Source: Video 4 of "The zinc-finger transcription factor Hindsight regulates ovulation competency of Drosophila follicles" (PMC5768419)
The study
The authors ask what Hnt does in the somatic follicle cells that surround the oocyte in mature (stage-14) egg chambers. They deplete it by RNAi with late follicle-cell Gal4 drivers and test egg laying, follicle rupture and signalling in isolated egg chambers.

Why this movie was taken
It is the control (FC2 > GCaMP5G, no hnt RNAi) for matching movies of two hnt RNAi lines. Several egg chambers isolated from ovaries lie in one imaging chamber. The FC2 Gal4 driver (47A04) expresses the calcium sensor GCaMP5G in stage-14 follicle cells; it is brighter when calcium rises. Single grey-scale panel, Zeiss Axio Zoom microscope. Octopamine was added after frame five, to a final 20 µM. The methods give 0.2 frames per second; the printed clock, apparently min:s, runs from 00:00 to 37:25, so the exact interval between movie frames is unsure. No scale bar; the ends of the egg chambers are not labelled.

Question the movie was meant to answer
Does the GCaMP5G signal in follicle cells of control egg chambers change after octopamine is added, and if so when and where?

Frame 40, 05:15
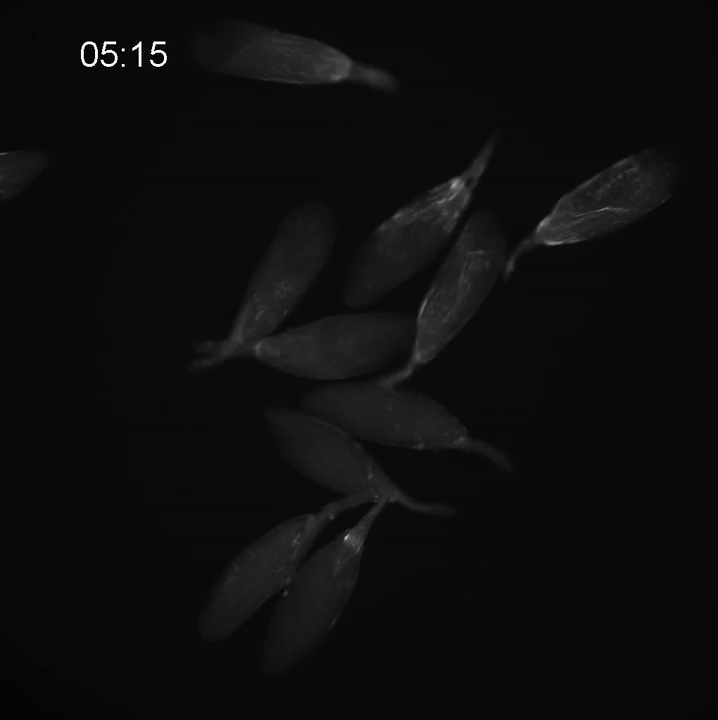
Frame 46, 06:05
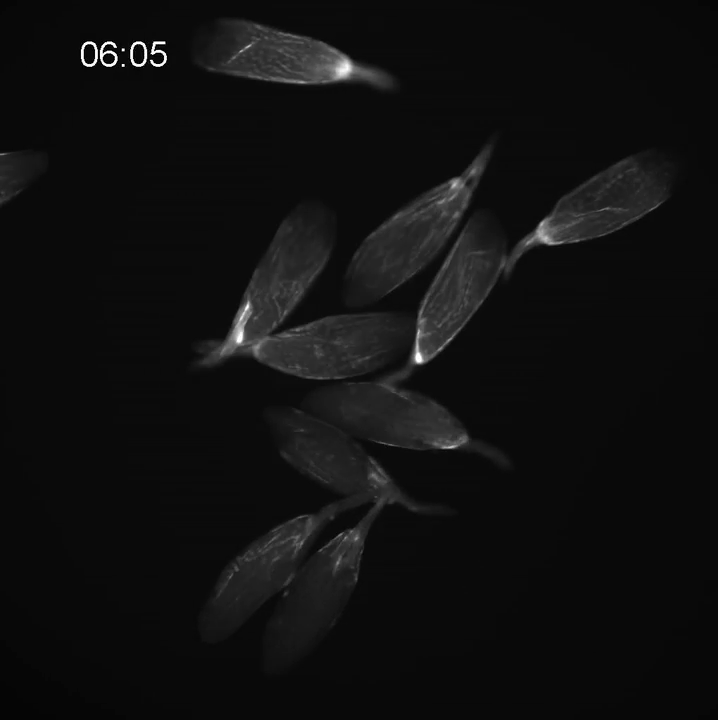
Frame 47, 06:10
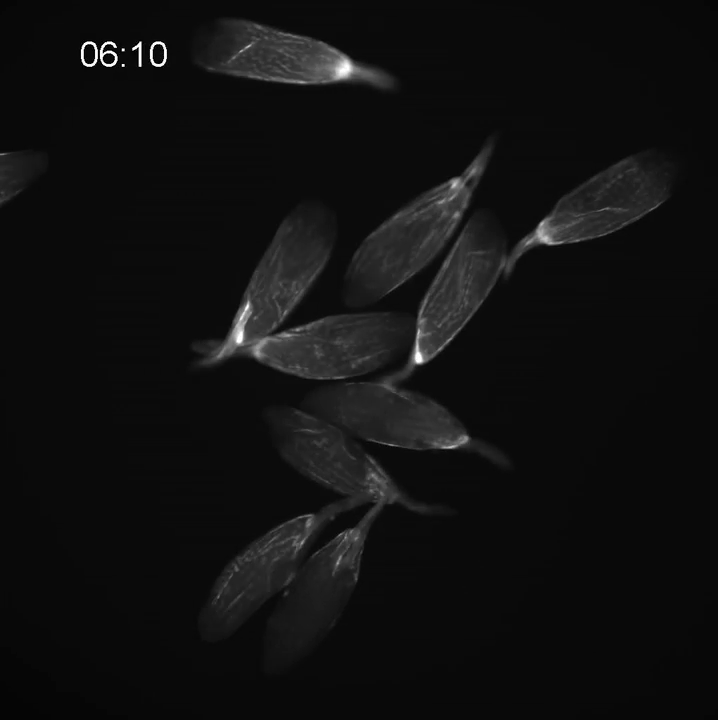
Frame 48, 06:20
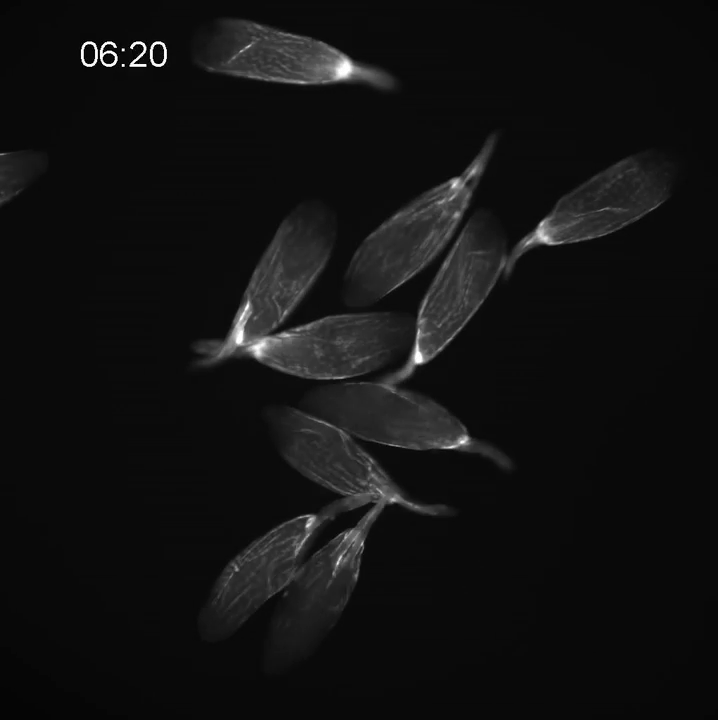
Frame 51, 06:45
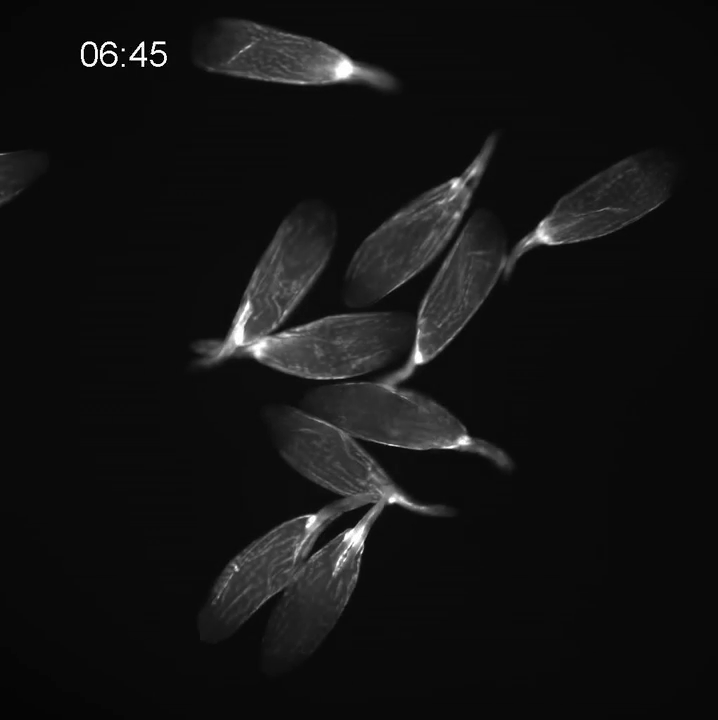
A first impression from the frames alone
The response has two phases: a brief calcium transient or wave, then a slower sustained rise without a front. In the upper central chamber a front runs back from the appendage end between about 05:05 and 05:30 and fades behind itself before most of the body brightens again by 06:05. The lowest chamber repeats this: a front at 06:20-06:45, then a frontless rise by 07:20. The top chamber is brighter at 05:05, dimmer at 05:15 and strongly bright by 06:05, so it may follow the same sequence. Store release followed by calcium entry would fit, but that is inference. Only the second phase might matter for rupture, so one peak value could hide a specific defect in the RNAi movies.

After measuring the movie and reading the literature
Brief calcium wave precedes lasting rise, once clearly
In one of ten fly egg chambers given octopamine, a weak calcium wave clearly crosses the surrounding cells and fades within about half a minute before the lasting calcium rise; two others show a weaker version and seven do not clearly show it.

First, what is missing or went against the claim. The claim that the octopamine response has two phases holds clearly in one of ten chambers of one movie, weakly in two more, and not clearly in seven. Pooled over the dish, biphasic blocks are no commoner during the response (18.9%) than before it (19.1%). The comparison with hnt RNAi is inconclusive: the block test could not separate those movies from their own background, and my RNAi kymographs were misplaced and discarded. No test of mechanism is possible with these files.

What is seen: mature Drosophila egg chambers are wrapped in follicle cells whose calcium rises after octopamine. In the upper central chamber, calcium spreads from the appendage end over frames 38-42, the body is visibly dim again at 43-44, and it brightens nearly everywhere around 46-48. Over half of its blocks lose more than 30% of their first rise before the second. Movement, lamp flicker and saturation do not explain this. The left-upper and horizontal middle chambers, not named by the first reader, show weaker local early activity, with ring-like fronts in the middle one but no base-to-far order. The lowest chamber has a front but little fall, and its half-maximum time still runs base to far. The top chamber has no reliable fall. Five others rise essentially once.

Onset also sweeps across the dish from upper right to lower left at about 62 px per frame, as expected if octopamine spread slowly after pipetting; some travel along chambers may be this sweep. The upper central front is nearly three times slower, and the top and lower-middle chambers have base-to-far delays well above the sweep's prediction, so some spread within the tissue is likely, but inferred.

A rising dose giving a threshold transient and then a sustained response is my preferred account. It is untested, and it does not explain why most chambers lack the fall. Wing discs show an agonist-dependent series of calcium patterns, and follicle cells in border-cell-stage egg chambers carry Inx2-dependent waves. Store release followed by entry is possible; ionomycin too gives transients before a plateau, so the shape does not identify a mechanism. That only the second phase matters for rupture has no support here.

The source paper reports an octopamine-induced rise and an averaged trace with one main rise; the 2015 paper reports a rise at about six minutes. I found no report of a preceding wave in mature follicles, within limited searches. What is left as new is small: a fading wave before the lasting rise in one clear chamber.

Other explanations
1. Store release then store-operated entry (the first reader's idea). For: transient then sustained is its expected form. Against: most chambers lack the fall, and ionomycin, which bypasses the receptor, also gives transients before a plateau (Fig. 6-supp 1D). Needs calcium-free medium, thapsigargin or Stim/Orai knockdown; none available, so untested. Probability 0.2.
2. Spontaneous or handling-evoked activity that happens to precede the response. For: the equal pre-response rate of biphasic blocks (19.1% against 18.9%) and spontaneous flicker. Against: only 5% of tissue blocks exceed threshold before the response, and four chambers (top, upper central, right, centre-right) share a median onset at frame 40. Probability 0.2.
3. Drug front along the chamber, then a second pulse or mixing. For: upper central and lowest lie along the sweep (cosine 0.95, 1.00); the centre-right chamber starts at its far end, against its own axis but with the sweep. Against: upper central, top and lower-middle delays (0.043, 0.036, 0.044 frames/px) exceed the sweep's prediction (0.015, 0.005, 0.003). Probability 0.16.
4. Focus, movement, lamp or compression. Against: shifts of 0.6 px or less, flat background, cell-scale detail over several frames. May explain tiny dips such as the top chamber's. Probability 0.04.

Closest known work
Nearest in assay, PMC4608792 (opened by keyword): same driver and sensor; octopamine raises follicle-cell calcium about six minutes after addition, maximum around 6:30. No wave or two phases in the passages returned; its S2 Movie was not seen.
Nearest in behaviour, PMC5256874 (opened): spontaneous calcium waves start in 1-2 follicle cells and spread through Inx2 in Drosophila egg chambers. Same tissue type; differs in follicle stage, and no octopamine or sustained phase.
PMC8601605 (opened): wing-disc calcium passes from spikes to transients, waves and fluttering as agonist rises. Different tissue, no octopamine.
PMC10917510 (opened): octopamine-evoked calcium in sperm-storage organs, with wave-like muscle transients; not a calcium study of follicle cells.
PMC11696257 (not opened; abstract): hormone-driven calcium waves in fly fat.
LEFT AS NEW: only that, in mature follicle cells exposed to octopamine, a wave that fades can come before the sustained rise (1 of 10 chambers clearly, 2 weaker, one movie).

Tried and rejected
Whole-body mean traces hide the dip, so axial fifths, small ROIs and 6-px blocks were used. The pooled block test failed to separate the response from pre-response activity or control from RNAi. The hand-placed RNAi kymographs in a check were misregistered (coordinates taken from contact sheets including the label strip; several strips read background) and are discarded; only that call's main-movie and Video 1 numbers are used. Correct RNAi kymographs were not run, as the call allowance was spent. A check was a typing error. Videos 2 and 3 were not opened. Chamber axes were placed by hand and the 30% dip threshold was chosen by me.

